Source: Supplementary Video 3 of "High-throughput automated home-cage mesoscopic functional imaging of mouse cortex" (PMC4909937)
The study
The authors build a home cage in which group-housed mice enter a tube and trigger their own head-fixation by a bar on the skull, while a low-cost Raspberry Pi camera images the cortex from above. Water is given from a spout in the tube.

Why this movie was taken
It shows raw fluorescence from one session in an awake transgenic GCaMP6 mouse (probably the GCaMP6s line; not stated for this file), before filtering or conversion to fractional change. GCaMP6, mainly in cortical neurons, brightens when calcium rises. Widefield view through intact bone and a coverslip window, in grey levels; both hemispheres are visible and the rest is black. The white cross is not explained. Camera rate 30 Hz; the printed clock runs from 0 to about 26.3 s; scale bar 1 mm. Timing of any water reward is not stated. The text mentions raw or aligned data; only one panel is shown.

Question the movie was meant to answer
How do the position and brightness of the cortical image behave over one session of self-initiated head-fixation, before any processing?

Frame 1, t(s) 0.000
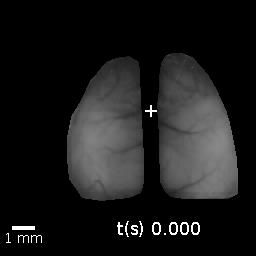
The dorsal cortex of an awake mouse lies exposed to the camera through intact skull, its two hemispheres separated by a masked strip over the midline. The narrow ends are probably frontal and the broad ends posterior, which would place motor areas in front, somatosensory areas to the side and visual areas behind. When cortical neurons fire, calcium enters through voltage-gated channels and synaptic receptors, binds GCaMP6 and raises its fluorescence. Each point sums many cell bodies, dendrites and axons, blurred by bone and tissue. Callosal axons link the hemispheres, so in other widefield studies matching areas often brighten together. The mouse has fixed its own head, and the session tests whether the cortex stays in place and how its raw signal varies.

Now the cortex shows resting fluorescence, brighter in the lateral and posterior territory and dimmer frontally. This gradient could reflect indicator expression, resting calcium, bone thickness or lighting, so a single raw frame cannot identify active areas. Surface vessels branch as dark lines because haemoglobin absorbs excitation and emitted light. Their sharp outlines suggest little head movement during this exposure, and they provide landmarks for later movement. Blood volume can also alter the raw signal.

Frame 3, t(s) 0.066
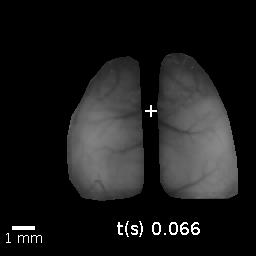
The cortex shows no clear change in raw fluorescence or position over these 66 ms, about two camera frames. The posterior and lateral cortex remains brighter than the frontal cortex in both hemispheres, and the surface vessels keep their course and branch points, so the head and brain have not visibly shifted. The vessels are the evidence here, because the mask outline need not move with the tissue.

Neurons are probably still firing, but the interval is short for the indicator. In other work, GCaMP6s takes roughly 100 ms or more to approach its peak after a spike and much longer to decay, while blood volume usually follows activity over about a second. Small, dispersed calcium changes would also be hard to see against the large resting signal. The unchanged image therefore gives a short-term baseline, without showing that the cortex is silent.

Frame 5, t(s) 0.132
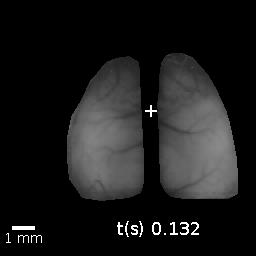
The cortex holds its position, while the frontal cortex of both hemispheres is slightly brighter than at the start: the frontal signal has risen by about 3% of its displayed level in 132 ms, whereas posterior cortex is unchanged to within about half a percent. The main surface vessels keep their positions and branch points, so a shift of the brain does not explain it. A brief frontal calcium rise is possible, but in single compressed frames a change this small could also be flicker in the image. Slight differences in how crisply fine vessels appear do not show a change in vessel diameter.

The record is long enough for GCaMP6 to begin reporting a strong, synchronous burst at the start, and the flat posterior signal makes a large cortex-wide burst unlikely. An awake mouse's heart usually beats about 10 times a second, so this span probably includes a heartbeat, yet no pulsation of the brain is visible at this resolution. Slower breathing and postural movements remain largely untested.

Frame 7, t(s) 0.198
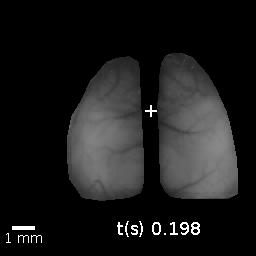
The cortex remains in place, and its frontal and limb territories stay slightly brighter than at the start on both sides, by about 1.5 to 3% of the displayed level, while posterior cortex stays flat. This could be the start of a small, bilateral calcium change in sensorimotor cortex, as spontaneous activity in awake mice is often symmetric, but the frontal part is still close to the flicker between frames. The main vessels keep their courses and branch points in both hemispheres. The arch-shaped posterior vessel and some fine frontal branches look crisper, but without a matching shift of neighbouring vessels this is more likely compression than dilation or movement.

The 198 ms record is now long enough to cover a full lick cycle, since mice typically lick at about 6 to 8 Hz. If this mouse is licking, which the view cannot show, the bar on the skull is holding the head well enough that no jaw-driven displacement is visible. A large, synchronous calcium rise across the whole cortex early in the record is unlikely.

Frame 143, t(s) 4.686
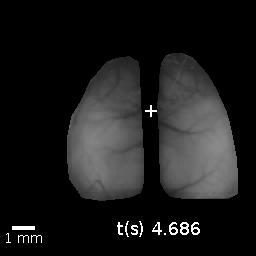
The sensorimotor cortex of both hemispheres has gone through bilateral swings in raw GCaMP6 fluorescence. The clearest lies behind the frontal cortex, in probable limb territory, where the signal fell to a trough at about 1.6 s and then rose by about 5% of its displayed level within half a second, on both sides together. In other awake mice, resting cortical activity is also largely symmetric and is clearest in more anterior regions [PMC10592480]. Shared callosal, thalamic or arousal input would produce this. Blood volume also changes the signal, although an upswing this quick favours calcium.

The lateral and posterior cortex has also brightened by about 2 to 4% since the first moments, with a step on both sides near 3.3 s that has not reversed. Its persistence is unlike a single GCaMP6s transient, so illumination, blood or compression could contribute. The posterior-to-frontal gradient keeps its form, so it mainly reflects stable factors such as expression, bone or lighting. The head is still held: the vessels keep their positions to within about 10 micrometres.

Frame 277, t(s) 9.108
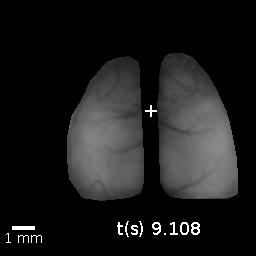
The frontal cortex of both hemispheres has undergone a strong, transient activation, the largest change so far. Raw GCaMP6 fluorescence began to rise near 4.9 s, spread over frontal and limb territory, and peaked at about 7.0 s, roughly 7 to 8% of the displayed level above its usual value in probable motor cortex. It was gone by about 8.5 s, and by 9.108 s the cortex is back near baseline. Posterior cortex rose only about 2% near 6 s and was falling when the frontal peak came, so this was not a change in lighting.

Two companion recordings with the same clock mark water from 6.7 to 7.1 s and show a similar bilateral frontal focus, so licking and reward probably drove the peak here. The rise began before that mark, which fits anticipation or body movement, but the mouse is not in view. In a later version of this cage, lick bouts came with large body movements and with anterolateral motor signals [PMC7332290]. Faster frontal flicker of about one percent, several times a second, is probably movement-related or optical, because GCaMP6s is slow. The vessels keep their positions, and the head has not shifted. The whole cortex is no dimmer than at the start, so bleaching is small.

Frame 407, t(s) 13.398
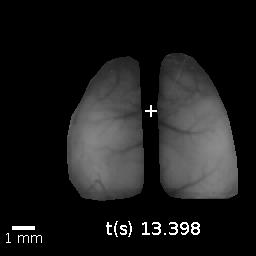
The frontal cortex brightens again on both sides, more weakly: raw GCaMP6 fluorescence rises briefly to about 4% of its displayed level above baseline near 10.4 s and falls back within about half a second. No water mark falls here in the companion recordings, so this is probably spontaneous activity or activity tied to a movement out of view. The limb and frontal territories then dip together to about 2 to 3% below baseline near 12.6 s and recover, while posterior cortex moves by only about 1%. By 13.398 s the cortex is near baseline, halfway through the session.

The symmetry of these swings fits shared drive to both hemispheres. Blood volume may add to the slower dip. The oblique posterior vessel and the vessels beside the midline keep their courses to within about 10 micrometres; since they lie on the brain surface, both the skull and the brain beneath it are staying in place. The fine bright line in the frontal cortex stays at the same place, so it is probably a fixed feature of the bone or window. The arch-shaped vessel keeps its outline when neighbouring moments are averaged, so there is no evidence of dilation.

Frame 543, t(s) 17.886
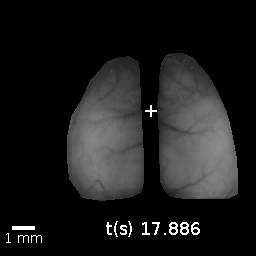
The cortex has passed through two distinct activations. Near 13.6 s the medial frontal cortex brightened, more strongly in the hemisphere that also carried a smaller focus far laterally, in probable barrel cortex; they reached about 7% and 4% of the displayed level above baseline and faded over about a second. Frontal and barrel cortex exchange connections in mice, so whisking or touch is a likely cause, though the whiskers are out of view.

A broader rise over frontal and limb territory of both hemispheres then began near 15.9 s, and the frontal part climbed again from about 17.1 s to peak near 17.4 s, about 6 to 8% above baseline. The pattern repeats the earlier peak near 7 s, with a small lateral focus on one side. Companion recordings mark water from 16.6 to 17.0 s, so licking and reward probably explain it, again with activity before the mark. Most of the frontal signal dropped within about 0.2 s, faster than GCaMP6s usually decays, so movement, blood or compression may have sharpened the fall; by 17.886 s it is about 1.5% above baseline. Vessels stay in place, so no large displacement created the pattern. Activity that appears in separate areas within a fraction of a second is too quick for spreading depolarization, which advances at about 3 to 6 mm per minute [PMC10912118].

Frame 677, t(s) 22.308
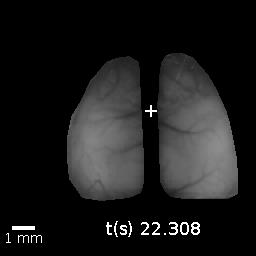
The cortex settles after the frontal activation and returns to smaller, mostly bilateral swings. The limb territory of both hemispheres dips to about 2 to 3% below baseline at 19.1 s, recovers by about 20 s and rises again near 21.3 s, when lateral frontal cortex also brightens by about 2%. A small rise of about 2% follows in the posterior cortex of one hemisphere near 21.6 s. By 22.308 s the frontal cortex is about 4% dimmer than at 17.886 s and a little below its baseline. These changes fit spontaneous activity and small movements, with blood volume as a possible slower contributor.

Nothing here resembles a generalized seizure. In some GCaMP6 mouse lines, epileptiform events appear as brief widefield flashes above 10% [PMC5604087]; the changes in this interval are several times smaller and slower, although display scaling makes the percentages only comparable in order of size. The vessels keep their courses, so the head remains held.

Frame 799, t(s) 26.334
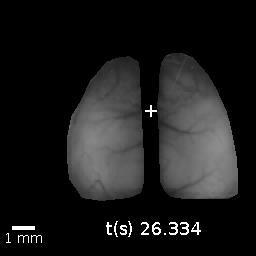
The cortex ends the record with a new posterior activation. The limb and frontal territories of both hemispheres sink to about 3 to 4% below baseline by 25.4 s and then brighten quickly at about 25.7 s. The posterior cortex of one hemisphere, in probable visual and retrosplenial territory, rises to about 4% of the displayed level above baseline near 26 s and is still raised at the last frame; the other hemisphere rises less. A smaller posterior rise occurred on the same side near 24.1 s. Visual input, eye movement or arousal could drive this, but none is recorded. The oblique vessel crosses part of the region, so altered blood absorption may add to the signal.

The oblique posterior vessel and those beside the midline keep their courses, including over the last 200 ms, so there is no sign of the head pulling free or of release. The mouse may still have moved its body or jaw, because rigid fixation would hide this. The whole cortex is not dimmer than in the first two seconds, so any bleaching over 26 s is too small to see. With so little displacement, movement should distort fractional changes little, but a single raw signal still cannot separate neuronal calcium from blood absorption.

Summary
The cortex stayed in place but was active throughout, with its strongest changes in the frontal cortex of both hemispheres. When neurons fire, calcium enters and binds GCaMP6, raising its fluorescence; pumps, exchangers and internal stores then lower calcium again. Each point sums many cell bodies and processes, while haemoglobin absorbs light.

From 0 to 4.7 s, limb territory swung up and down by about 5% of the displayed level on both sides together. Frontal cortex then rose from 4.9 s and peaked at 7.0 s, about 7 to 8% above baseline, and did so again at 17.4 s after a rise beginning near 15.9 s. Both peaks lie close to the water marks in companion recordings with the same clock, at 6.7 to 7.1 and 16.6 to 17.0 s, so licking and reward probably drove them. Between them came a weaker frontal rise at 10.4 s and, near 13.6 s, an activation of medial frontal and probable barrel cortex that was stronger in one hemisphere. The record closed with small bilateral swings and a posterior rise, mainly on one side, near 26 s.

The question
The movie answers this well for one session. Position is stable: surface vessels move by less than a quarter of a pixel, within about 10 micrometres, apart from a slow forward drift of roughly 5 micrometres between the first five seconds and the rest. This fits firm head-fixation, but if the frames had already been aligned, it would not test movement independently. The mask outline cannot test it either. Raw brightness is not constant. The whole cortex varies by about 2 to 3% either side of its mean, and local areas by up to about 8%, while the posterior-to-frontal gradient persists and no net bleaching is seen. The changes are regional, so lighting alone cannot explain them, but neuronal calcium and blood absorption are mixed. Percentages refer to displayed grey levels, which may have been rescaled. The moments of fixation and release are not shown. The kymograph crosses the printed clock, so its step near 10 s says nothing about cortex.

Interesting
1. Frontal activity rises one to two seconds before each companion water mark. Anticipation, early licking or general body movement could cause this. I am confident of the rise and less sure of its cause, since water timing in this recording is inferred. A lick sensor and body camera, with water given at unpredictable times, would separate the explanations.

2. Near 13.6 s, medial frontal cortex and a probable barrel-cortex site brighten in the same hemisphere more than in the other, whereas most other frontal events are nearly symmetric. Asymmetric whisker movement or touch is my guess, with moderate confidence in the areas. Whisker video and silencing of either site would test whether one drives the other.

3. Frontal fluorescence falls at 17.5 s within about 0.2 s, faster than GCaMP6s normally decays, and frontal cortex flickers by about one percent several times a second during its active periods. Movement, blood or compression may add to calcium here; confidence is low. Uncompressed frames with a calcium-insensitive reflectance channel would decide.

